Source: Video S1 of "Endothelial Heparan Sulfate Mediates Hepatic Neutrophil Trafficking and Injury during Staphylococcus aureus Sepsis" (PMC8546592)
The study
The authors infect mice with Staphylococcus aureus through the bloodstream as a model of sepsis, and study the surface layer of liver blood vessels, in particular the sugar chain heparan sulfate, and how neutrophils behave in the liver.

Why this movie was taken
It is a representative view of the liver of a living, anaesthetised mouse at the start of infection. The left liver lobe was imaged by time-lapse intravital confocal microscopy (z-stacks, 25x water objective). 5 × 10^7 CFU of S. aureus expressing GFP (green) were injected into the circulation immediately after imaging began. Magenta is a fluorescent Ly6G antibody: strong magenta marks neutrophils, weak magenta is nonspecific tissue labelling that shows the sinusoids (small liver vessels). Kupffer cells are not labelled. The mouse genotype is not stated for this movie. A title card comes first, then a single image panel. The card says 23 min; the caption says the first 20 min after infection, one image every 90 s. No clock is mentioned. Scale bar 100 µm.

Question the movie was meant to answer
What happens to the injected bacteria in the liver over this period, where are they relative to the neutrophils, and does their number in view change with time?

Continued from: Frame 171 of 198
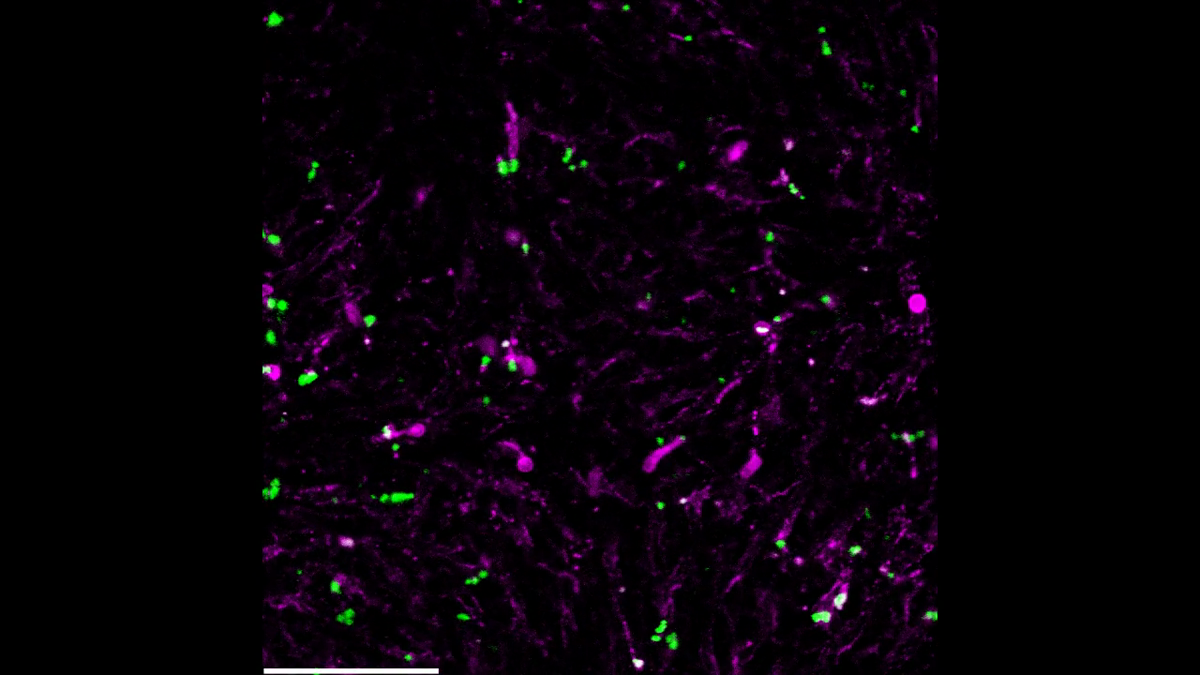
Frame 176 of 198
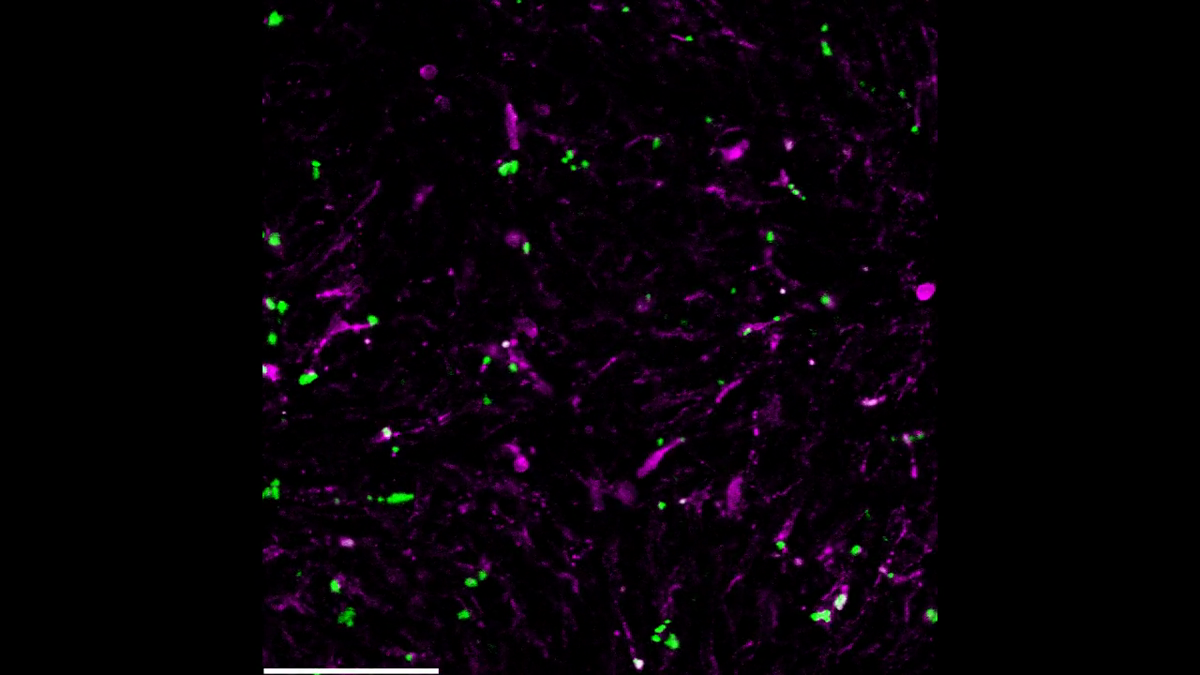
Neutrophils now part from some bacteria and appear to carry others. Over two new acquisitions (about 3 min), the rounded cell right of centre flattens into a thin Ly6G-positive profile, and its GFP-positive cargo shrinks to a compact spot at one end. That spot has moved roughly 9 µm from where the cell first appeared, while a GFP spot next to it stays fixed, so carriage by the neutrophil remains the better reading. 

Elsewhere contact ends without removal. The lower-left neutrophil extends away and its body is lost from view, leaving the merged GFP spot in place with a Ly6G-positive fragment around it, perhaps a torn-off rear. The cell at the upper clump draws back, opening a gap from bacteria that do not follow. At the left, a Ly6G-bright cell stretches into a branched shape between two fixed GFP sites, suggesting spreading, although two adjoining cells could look alike.

The tailed neutrophil jumps nearly 20 µm, then pauses. The creeping GFP spot continues for another 20 µm or so without a Ly6G-bright cell, favouring an unlabelled carrier or sliding along the vessel. Faint rounded cells newly enter. Bacterial numbers show no clear net change, although signal is now dimming across the whole field.

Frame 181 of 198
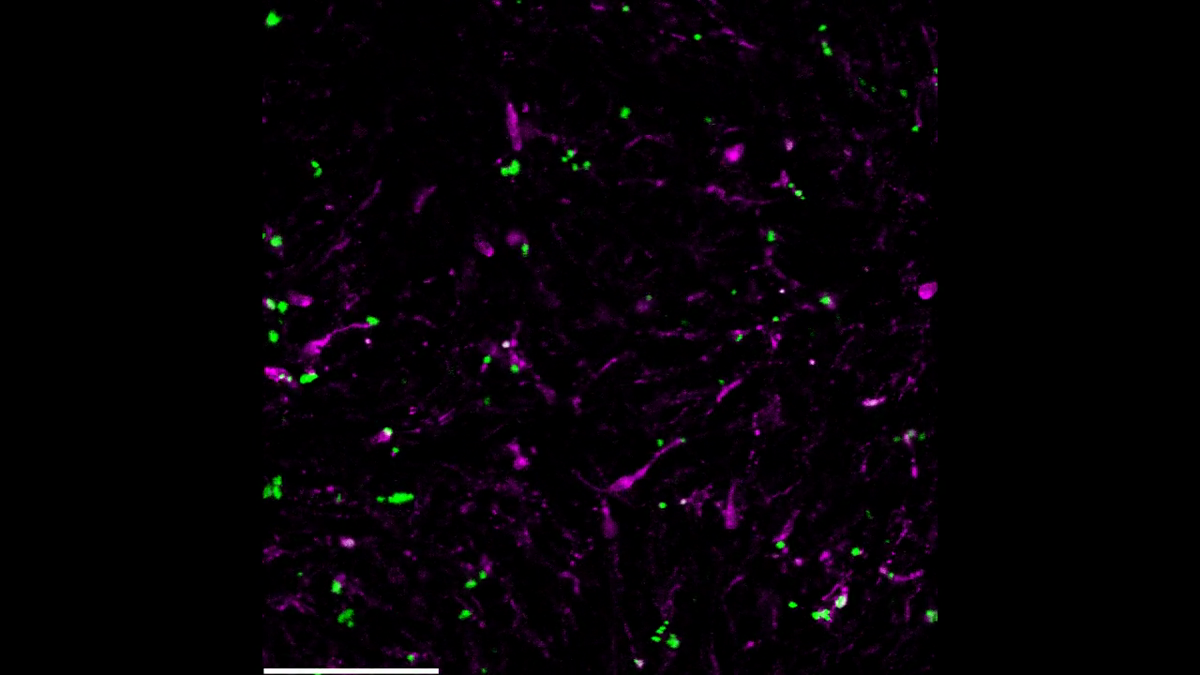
Two neutrophils now appear to move bacteria while others stretch away from bacteria that stay anchored. Over two new acquisitions (about 3 min), GFP lying in the left-edge neutrophil travels about 12 µm inward with the cell, and the site it had occupied since early in the infection is left empty. The neutrophil has therefore probably pulled held bacteria free, the clearest sign so far of active removal, although part of the cell lies beyond the edge of view. Right of centre, the GFP cargo shifts another 5 µm or so with a small Ly6G-positive body still around it, which supports carriage.

The branched Ly6G-bright shape at the left resolves into one polarised cell, favouring a single neutrophil over two adjoining ones. Its body moves roughly 15 µm away from a GFP spot while a thin tail still reaches that spot, which does not budge. The central neutrophil advances 20 to 25 µm and also draws out a long rear tether. Such tails probably reflect slow release of rear adhesions.

The creeping GFP spot covers another 25 µm without a Ly6G-bright cell, strengthening the case for an unlabelled carrier. Most other bacterial sites persist.

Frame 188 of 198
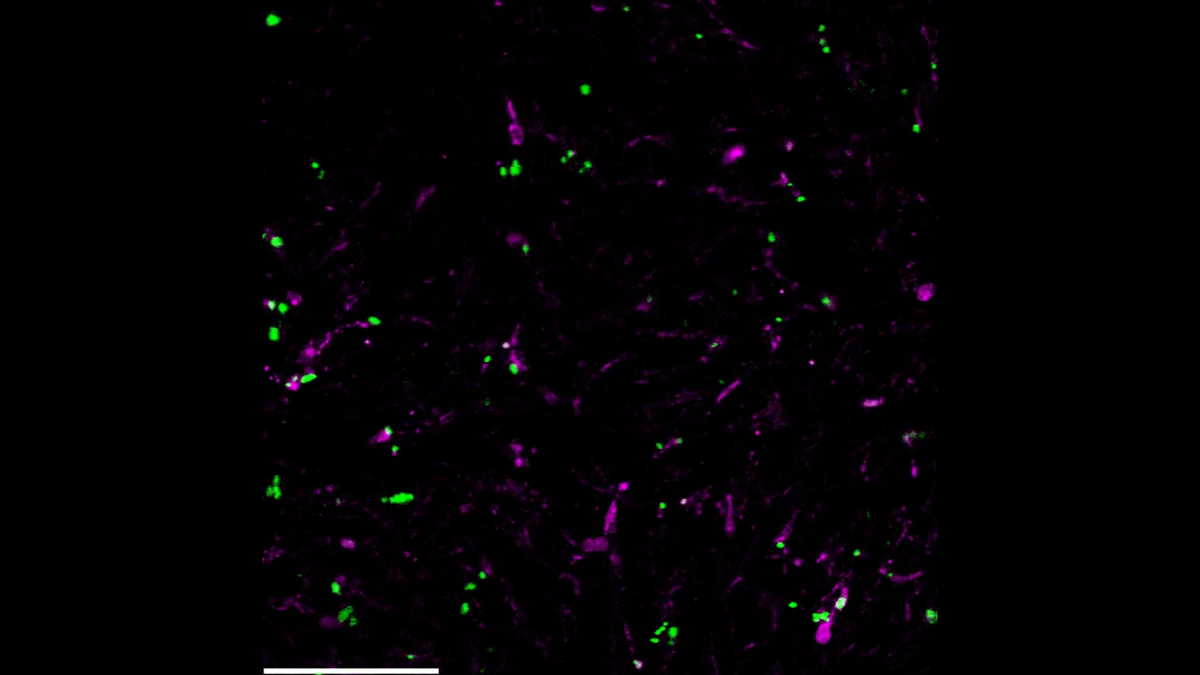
Neutrophils keep visiting bacteria, carrying a few and leaving most anchored. Over three new acquisitions (about 4.5 min), the left-edge neutrophil brings its GFP cargo up against the neighbouring clump and stops there. Right of centre, the small Ly6G-positive body and its GFP move on together by about 15 µm. By contrast, a very bright Ly6G-positive cell arrives at the long-held lower-right cluster, overlaps it, then shifts about 10 µm to the far side, still touching, while the clump barely moves. That fits adhesion and probing better than rapid removal.

The central neutrophil turns into an adjoining channel and advances nearly 20 µm, toward a fainter cell already there. Its tether thins and breaks. The Ly6G streak left beside the GFP spots was largely there before this cell arrived, so it is weak evidence of shedding; a bright knob at the bend of the channel, still joined to the cell's rear, is new. The left neutrophil's tail becomes beaded at its fixed GFP spot, though whole-field dimming may exaggerate the breaks.

The creeping GFP spot covers roughly another 25 µm, more slowly at first, still without a Ly6G-bright cell. Most bacterial sites persist, with no clear net change.

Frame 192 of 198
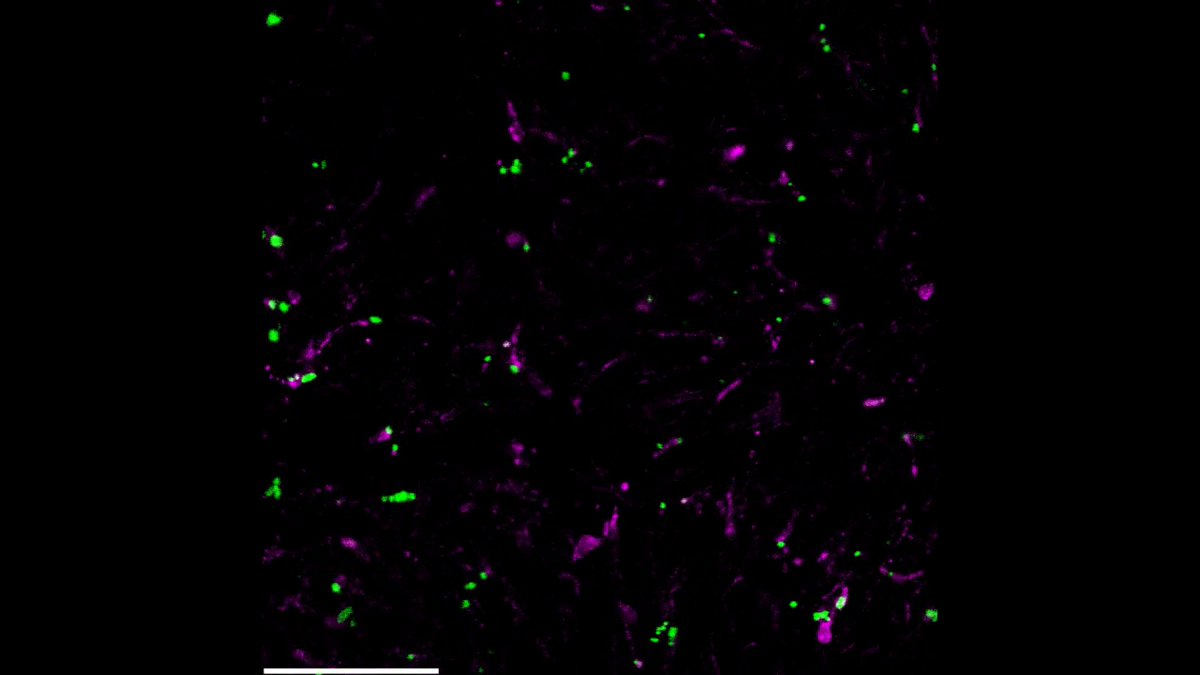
Bacteria mostly stay anchored while neutrophils reshape and probe around them, over a single new acquisition (about 90 s). Below the centre, the fainter neutrophil spreads into a wedge whose tip reaches roughly 10 µm farther along its channel, as in a crawling cell pushing out its front. The cell behind it shortens and pulls clear of the bright Ly6G-positive knob at the bend of the channel. The knob does not move and was absent before this cell crawled past, so membrane torn from its rear is likely.

Nearer the middle, a faint Ly6G-positive body lengthens toward a held GFP site that already has Ly6G signal at it, possibly a neutrophil extending to that site. The bright cell at the lower-right cluster stays in contact without shifting the clump, so adhesion there lasts but removal is not seen.

The creeping GFP spot travels another 13 µm or so, still without a Ly6G-bright cell. Its smaller size means little, because Ly6G and GFP signals are fading together across the whole field. For the same reason, a small fall in visible bacteria cannot be read as clearance.

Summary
The liver filters bacteria from slow sinusoidal blood. About 50 GFP *S. aureus* spots were present in the first image (frame 123) and about 70 by frame 128, too quickly for division. Few spots kept their place at first (about 3 in 10 between the first two images), but by frame 135 nearly 9 in 10 did: a brief phase of passage and capture gave way to stable retention. Neutrophils were few until about frame 149, when more passed through. From frame 152 some settled on bacteria already held. Most stretched, probed and left with the bacteria in place, but a few appeared to carry bacteria. Kupffer cells probably anchor many sites, since they take most blood-borne *S. aureus* at once in other mouse work [PMC4389265], but neither they nor endothelium are labelled.

Timing is uncertain. The movie holds 30 distinct images, about 43 min at the stated 90 s but 48 s apart if the card's 23 min is right. Companion movies show about 37 images for 60 min, which favours roughly 90 s. Signal fades across the whole field from about frame 164; a companion movie fades alike and then recovers at once, which suggests focus or coupling rather than bleaching.

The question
Injected bacteria arrive quickly and most arrest as spots or clumps that keep their places. Most lie away from Ly6G-bright neutrophils: about one spot in ten touches Ly6G-bright signal early, largely fixed dual-channel bodies, rising to about one in four by frames 164-174. The number in view rises from about 50 to 70 by frame 128, GFP area roughly doubles by frame 132, and both then stay level or ease slightly until fading makes late counts unreliable. Clumps hide true bacterial numbers. The movie supports capture in the liver, but cannot identify the holding cell, test heparan sulfate, or show whether bacteria are alive.

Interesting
1. Some neutrophils probably move bacteria. A right-edge cell took GFP into its outline (frames 142-152); a left-edge cell settled on a held spot and moved off with it, about 14 µm from its old site (frames 164-183); a third cell's cargo travelled nearly 30 µm (frames 171-188). Co-movement is good evidence of attachment, and a companion movie shows it more clearly, but uptake is not proven. Test with a pH-sensitive bacterial reporter and thin optical sections.

2. One GFP spot, nearly stationary from frame 130, moved about 125 µm between frames 154 and 191 without a Ly6G-bright cell, at about 7 µm/min from frame 161 if images are 90 s apart. That is near the speed of monocytes patrolling small vessels elsewhere, about 9-17 µm/min [PMC5742122]. A monocyte or other unlabelled carrier, or sliding, is possible. Label CX3CR1 or CCR2 cells and endothelium.

3. Crawling neutrophils drew out long tails, and at least one left a Ly6G-positive knob where none had been (frames 181-192). Neutrophil tails that adhere through integrins can detach as membrane trails [PMC7806483]. I am moderately confident. Test with a membrane reporter and integrin or CD44 blockade.

